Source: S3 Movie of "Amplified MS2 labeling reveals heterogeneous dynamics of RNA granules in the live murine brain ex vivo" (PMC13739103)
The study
The authors image Actb mRNA and its protein complexes (RNA granules) in fresh acute brain slices by two-photon microscopy. In the ActbMBS/MBS knock-in mouse, both Actb alleles carry 24 MS2 stem loops in the 3' UTR. A viral reporter, the MS2 capsid protein fused to four superfolder GFPs (MCP-4×sfGFP), binds these loops.

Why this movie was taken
To look at Actb RNA in glial cells. It shows one Gfap+ cell in the hippocampus of an ActbMBS/MBS mouse; for Gfap+ cells the text describes an AAV with the synthetic GfaABC1D promoter and a reporter without a nuclear localization signal. Single greyscale panel: brightness is sfGFP, spots are read as Actb RNA granules, and unbound reporter gives diffuse background. The exact glial type and hippocampal region are not stated. No drug treatment is mentioned. 50 frames over 33.8 s (about 0.68 s per frame, calculated), played at 30× speed. No scale bar or clock.

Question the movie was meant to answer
Where in this cell are the Actb RNA spots, and how, if at all, do they move over time?

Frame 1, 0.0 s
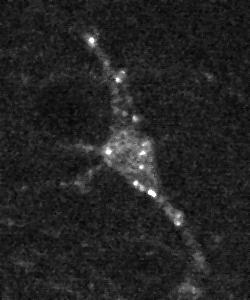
This Gfap+ glial cell, perhaps an astrocyte, is making β-actin mRNA whose 3' UTR stem loops are bound by MCP-4×sfGFP. Each transcript can carry many reporters, so an RNA granule stands out against unbound protein filling the cytoplasm. In fibroblasts and neurons, zipcode-binding proteins package Actb mRNA, motors carry it along the cytoskeleton, and anchoring lets actin be made locally. Glia must likewise supply long processes, and the movie asks whether their granules travel, jiggle or stay docked over about half a minute.

At the start, granules already occupy both the soma and the processes. The cell body extends two thicker processes in roughly opposite directions and two finer, dimmer branches from one side. Several bright granules lie in the soma, many toward its margins, with a cluster where one thick process leaves the cell body. Others sit farther out along both thick processes, so RNA has probably been exported well beyond the soma. The thin branches show mostly weak, patchy signal. Diffuse reporter spans the soma without a clearly dark nucleus, so I cannot place the nuclear boundary. The brightest spots may hold several mRNAs or unresolved neighbouring granules, though reporter aggregates or autofluorescent lysosomes could look similar. One frame cannot tell moving granules from anchored ones.

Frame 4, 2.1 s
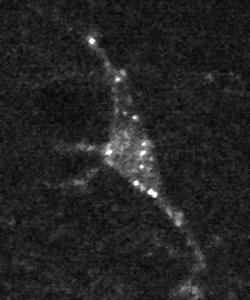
The bright granules are holding their places, so over these two seconds the cell keeps most of its visible Actb RNA confined rather than in transit. The same granules persist along the soma margins, at the base of the thick process and out at the far end of the opposite one, with shifts no larger than frame-to-frame jitter. A motor-driven run at the roughly 1 µm/s measured for Actb RNA in dendrites (PMC9804286) should probably have shown as a clear step, and a freely diffusing particle should have wandered. Tethering to actin or trapping in crowded cytoplasm could both explain this, as could immobile aggregates or lysosomes.

The brightest body at the process base is a pair of touching spots in every frame so far, supporting the idea of unresolved neighbouring granules. The granule at the soma corner near the thin branches elongates, perhaps through small local motion. Fainter soma spots come and go, and a granule farther along the thick process dims; focus changes or noise could explain both, so I would not call this RNA release or decay.

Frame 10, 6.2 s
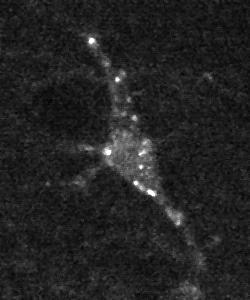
The cell still holds most of its visible Actb RNA in place, so confinement now extends over about six seconds. The far process granule, the soma-margin row and the pair at the process base keep their positions, and no granule makes a directed run. A constraint such as cytoskeletal anchoring is probable, though immobile aggregates would look the same.

Small changes occur within these fixed sites. The granule at the soma corner becomes compact again, so its elongation was reversible, consistent with local jiggling or two unresolved particles shifting. Along the opposite soma margin, the upper granule of a pair fades by nearly a fifth over several frames while its neighbour stays bright and elongated. Reporter bleaching does occur, but the diffuse soma signal has lost only about 6%, so it explains little of this fade; a small move in depth is likelier than RNA decay, which I cannot exclude.

In the process bearing the far granule, two faint sites sharpen by 6.2 s: one midway out from the soma, about twice as bright over its surroundings in the last two frames, and one nearer the far granule. Both lie where weak signal already lay, so they probably moved into focus rather than arriving from the soma.

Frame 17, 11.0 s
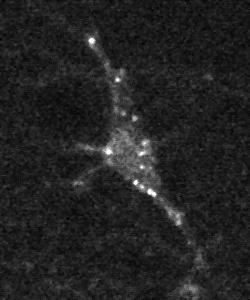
The cell keeps its brightest Actb RNA granules confined out to 11 seconds: the far process granule, the soma-corner granule and the chain at the opposite process base remain at their sites, without a directed run. This strengthens the case for constraint over free diffusion, but does not separate cytoskeletal tethering from crowding or immobile aggregates.

The upper granule of the soma-margin pair, which had faded, brightens again within about a second and flickers thereafter at the same place. This makes RNA decay an unlikely cause of the earlier dimming and favours small movements through the focal plane, or noise. Between the granules along the process base, a weaker spot becomes more distinct where signal already lay, so several particles probably sit close together there.

Fainter spots are less stable. The one that had sharpened near the far granule blends back into the process, and another in the same process nearly disappears. Neither can be followed to a new position, so these losses do not show transport.

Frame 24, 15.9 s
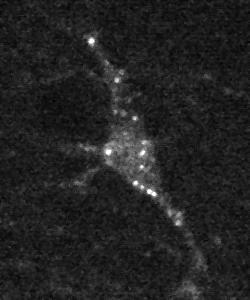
The cell still holds its brightest Actb RNA granules in place at nearly 16 seconds. The far process granule, the soma-corner granule and the chain at the opposite process base all keep their sites, and none makes a directed run. The chain is clear here as four spots in a row along one edge of the cell. The same four sites have been occupied since the start, and the second varies most in sharpness. Such an arrangement could reflect docking along a cytoskeletal bundle, or just the narrow space there; actin and microtubules are not labelled.

Confinement still allows local motion. The elongated soma-margin granule looks steeper from about 13.8 s without leaving its site, as two close particles shifting against each other might do, but the angle varies almost as much from frame to frame. Its upper neighbour continues to flicker, and the granule below it shows a dim companion at 13.1 s that weakens again.

Dimmer granules remain hard to follow. A faint spot in the soma, near the base of the process bearing the far granule, shows intermittently, as it did at about 9 and 10 s, and blends into the cytoplasm by 15.9 s. Drift through focus or noise explains this as well as RNA movement does.

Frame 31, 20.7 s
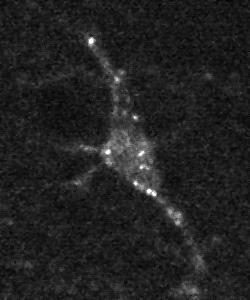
The cell keeps most of its main Actb RNA granules docked or trapped to nearly 21 seconds, but one granule makes a small lasting shift. The granule near the soma in the process bearing the far granule moves outward between 15.9 and 16.6 s and stays displaced by about a third of its own width. The other bright granules do not share this shift, so slice drift does not explain it; a tether giving way a little or a short active step could. It is not a run, since the granule stops at once.

The far process granule, the soma-corner granule and both ends of the chain at the opposite process base stay put. The elongated soma-margin granule remains steeply tilted in most frames, probably a small rearrangement within its site.

Weaker granules vary while these neighbours persist. The second spot in the chain blurs into a faint bridge, and the upper soma-margin granule often spreads into diffuse signal from about 17 s. The dim companion beside the granule below returns at 20.7 s where it had shown at 13.1 s, so it is a recurring weak site. Farther down that thick process, a cluster dominated by one spot becomes several of similar brightness. Small moves in depth or noise probably explain these changes; none demonstrates granule splitting, RNA release or decay.

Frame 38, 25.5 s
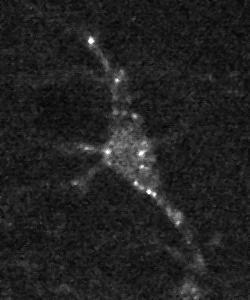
The cell keeps its brightest Actb RNA granules confined for a further five seconds, and the weaker signals mostly fluctuate around existing sites. The far process granule, the soma-corner granule and the ends of the process-base chain stay put. The granule that shifted outward near the soma does not return, so its small displacement outlasts ordinary jiggling, yet it still does not start a run.

In the chain, the second spot becomes distinct again from about 22 s, so its earlier blur was not lasting RNA loss. The upper soma-margin granule also reappears at its old site by 21.4 s, though its brightness still varies. The dim companion noted at 20.7 s fades in the next frame and shows again at 25.5 s, as a weak particle bobbing through focus would; it gives no evidence of splitting or arrival. The cluster farther down that process keeps changing its brightness pattern without sending a spot outward.

Tethered particles jiggling through the focal plane, plus noise, probably explain these fluctuations. In dendrites of unstimulated hippocampal neurons, about 88% of Actb particles were classed as stationary (PMC10946522), so stillness over seconds is compatible with real RNA. This short record cannot exclude rarer transport here, nor can stillness alone exclude aggregates.

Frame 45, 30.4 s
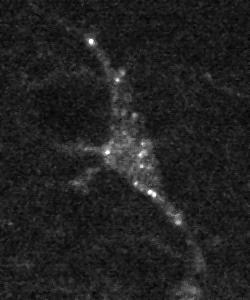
The cell still keeps its main Actb RNA granules confined at 30 seconds, with changes mostly limited to brightness and arrangement inside existing sites. The far process granule, the soma-corner granule and both ends of the process-base chain stay put, and none makes a directed run. The granule displaced outward near the soma creeps a little farther, to about half its own width from its place at 15.9 s, which fits slow slippage of a tether better than motor transport.

The elongated soma-margin granule dims and looks uneven from about 28.3 s, while its upper neighbour is a distinct spot again at 30.4 s. This fits several close particles shifting in depth better than one rigid body, though noise contributes. In the cluster farther down that thick process, one spot at the outer end dominates again from 29.0 s without advancing, so the earlier evening-out of brightness was reversible.

In one thin branch, an elongated signal near the soma weakens, returns at 29.0 s and fades again, always at the same site. A compact spot has lain there for much of the second half of the record, so RNA probably reaches fine branches too, but I see no passage into or out of the soma.

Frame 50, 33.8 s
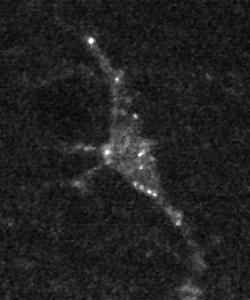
The cell ends the record with its brightest Actb RNA granules at nearly the sites where they began: in both thick processes, at the soma corner, along the soma margin and in the process-base chain. Over nearly 34 s none makes a directed run, so most bright RNA here is probably docked or trapped, though stationary aggregates or lysosomes remain possible. The exception is the granule near the soma in the process bearing the far granule, which stays about half its own width farther out.

The weaker sites again recover in place. The chain's second spot returns, restoring the row of four. The elongated soma-margin granule regains a bright core, now nearer its inner end, while its upper neighbour blurs from 31.0 s. The granule below nearly vanishes from 31.7 s and reappears at 33.8 s, which favours jiggling through focus or noise over decay. The outer-end patch of one thin branch flickers at its usual site, with no spot travelling there.

Diffuse reporter in the soma is now about 14% below its starting level, and several granules have lost 20–30%. Bleaching probably accounts for most of this, perhaps with slow focus drift, so the dimming is no sign of RNA turnover. RNA already in the processes could support local actin synthesis, but translation is not reported here, and rarer or dimmer moving granules could be missed.

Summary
This Gfap+ glial cell keeps Actb RNA, marked by MCP-4×sfGFP bound to its 3' UTR stem loops, in granules spread through the soma and processes. In other cells, zipcode-binding proteins, motors and cytoskeletal anchors place this RNA for local actin synthesis; neurons lacking IGF2BP1/ZBP1 transport and anchor it less (PMC9477413). None of these is labelled here.

At 0 s granules already lie along the soma margins, in a chain of four at one thick-process base and far along the opposite process. Through 33.8 s the brightest keep their sites, and none makes a directed run. Movement is local. One granule near the soma shifts outward between 15.9 and 16.6 s and ends about half its own width away. The elongated soma-margin granule varies in tilt and brightness within its site. The chain's second spot blurs at about 20.7 s and is distinct again from about 22 s. Weaker granules fade and return in place, which favours jiggling through focus or noise over decay. Diffuse reporter also dims by about 14%, probably bleaching. Tethering or crowding probably holds the granules, although stationary aggregates or lysosomes could look similar.

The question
The movie answers location fairly clearly and movement partly. The spots occupy the soma, often near its edge, and both thick processes (0.0 s). The thin branches carry weaker patches that stay at fixed sites throughout, one of them compact from about 17 s; I cannot assign these firmly to RNA. The brightest spots are confined, as comparing 0.0, 15.9 and 33.8 s shows. They jiggle, flicker or shift slightly, with no run along a process or passage into or out of the soma; a moderately bright granule running for several frames should have been noticed. One focal plane, one cell and 34 s could miss rare, dim or out-of-plane transport.

Stillness has two readings. In dendrites of unstimulated neurons about 88% of Actb particles were stationary (PMC10946522), so resting RNA is expected. Yet in the paper's two other movies of this reporter, only about 33% and 21% of bright spots have a spot at the same place some 27 s later, against about 69% here. Those movies show other cells at other settings, so the glial RNA may be more firmly held, or some spots here may not be RNA. Without an RNA-negative control, the movie alone cannot decide.

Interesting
1. Four granules line one edge of the process base from the start, clearest at 15.9 and 33.8 s. They may dock on a shared cytoskeletal bundle, or narrow cytoplasm may align them. The row is clear; docking is a guess, though in axons Actb RNA docks where F-actin is rich (PMC9804286). Actin and microtubule labels, then latrunculin or nocodazole, would test it.

2. One confined granule shifts and does not return. The granule near the soma in the process bearing the far granule steps outward just after 15.9 s, creeps farther by 30.4 s and stays there, while the far granule barely moves. A flexible or slipping tether, or a short active step, could explain this. The shift is clear; its cause is not. Faster volumetric tracking with fixed fiducials would help.

3. The cell has a roughly triangular soma and two dominant processes rather than a visibly bushy astrocyte arbour. Averaged over the record, more faint branches appear, including one that curves past a rounded dark area, possibly an unlabelled cell body or a vessel. It could be an astrocyte cut by the focal plane, a different glial type or an off-target neuron; a systemically delivered GfaABC1D-Cre virus marked many neurons in mouse brain, about 29% of labelled cells (PMC10654773). I am unsure; a z-stack and staining for GFAP, SOX9 and NeuN would decide.

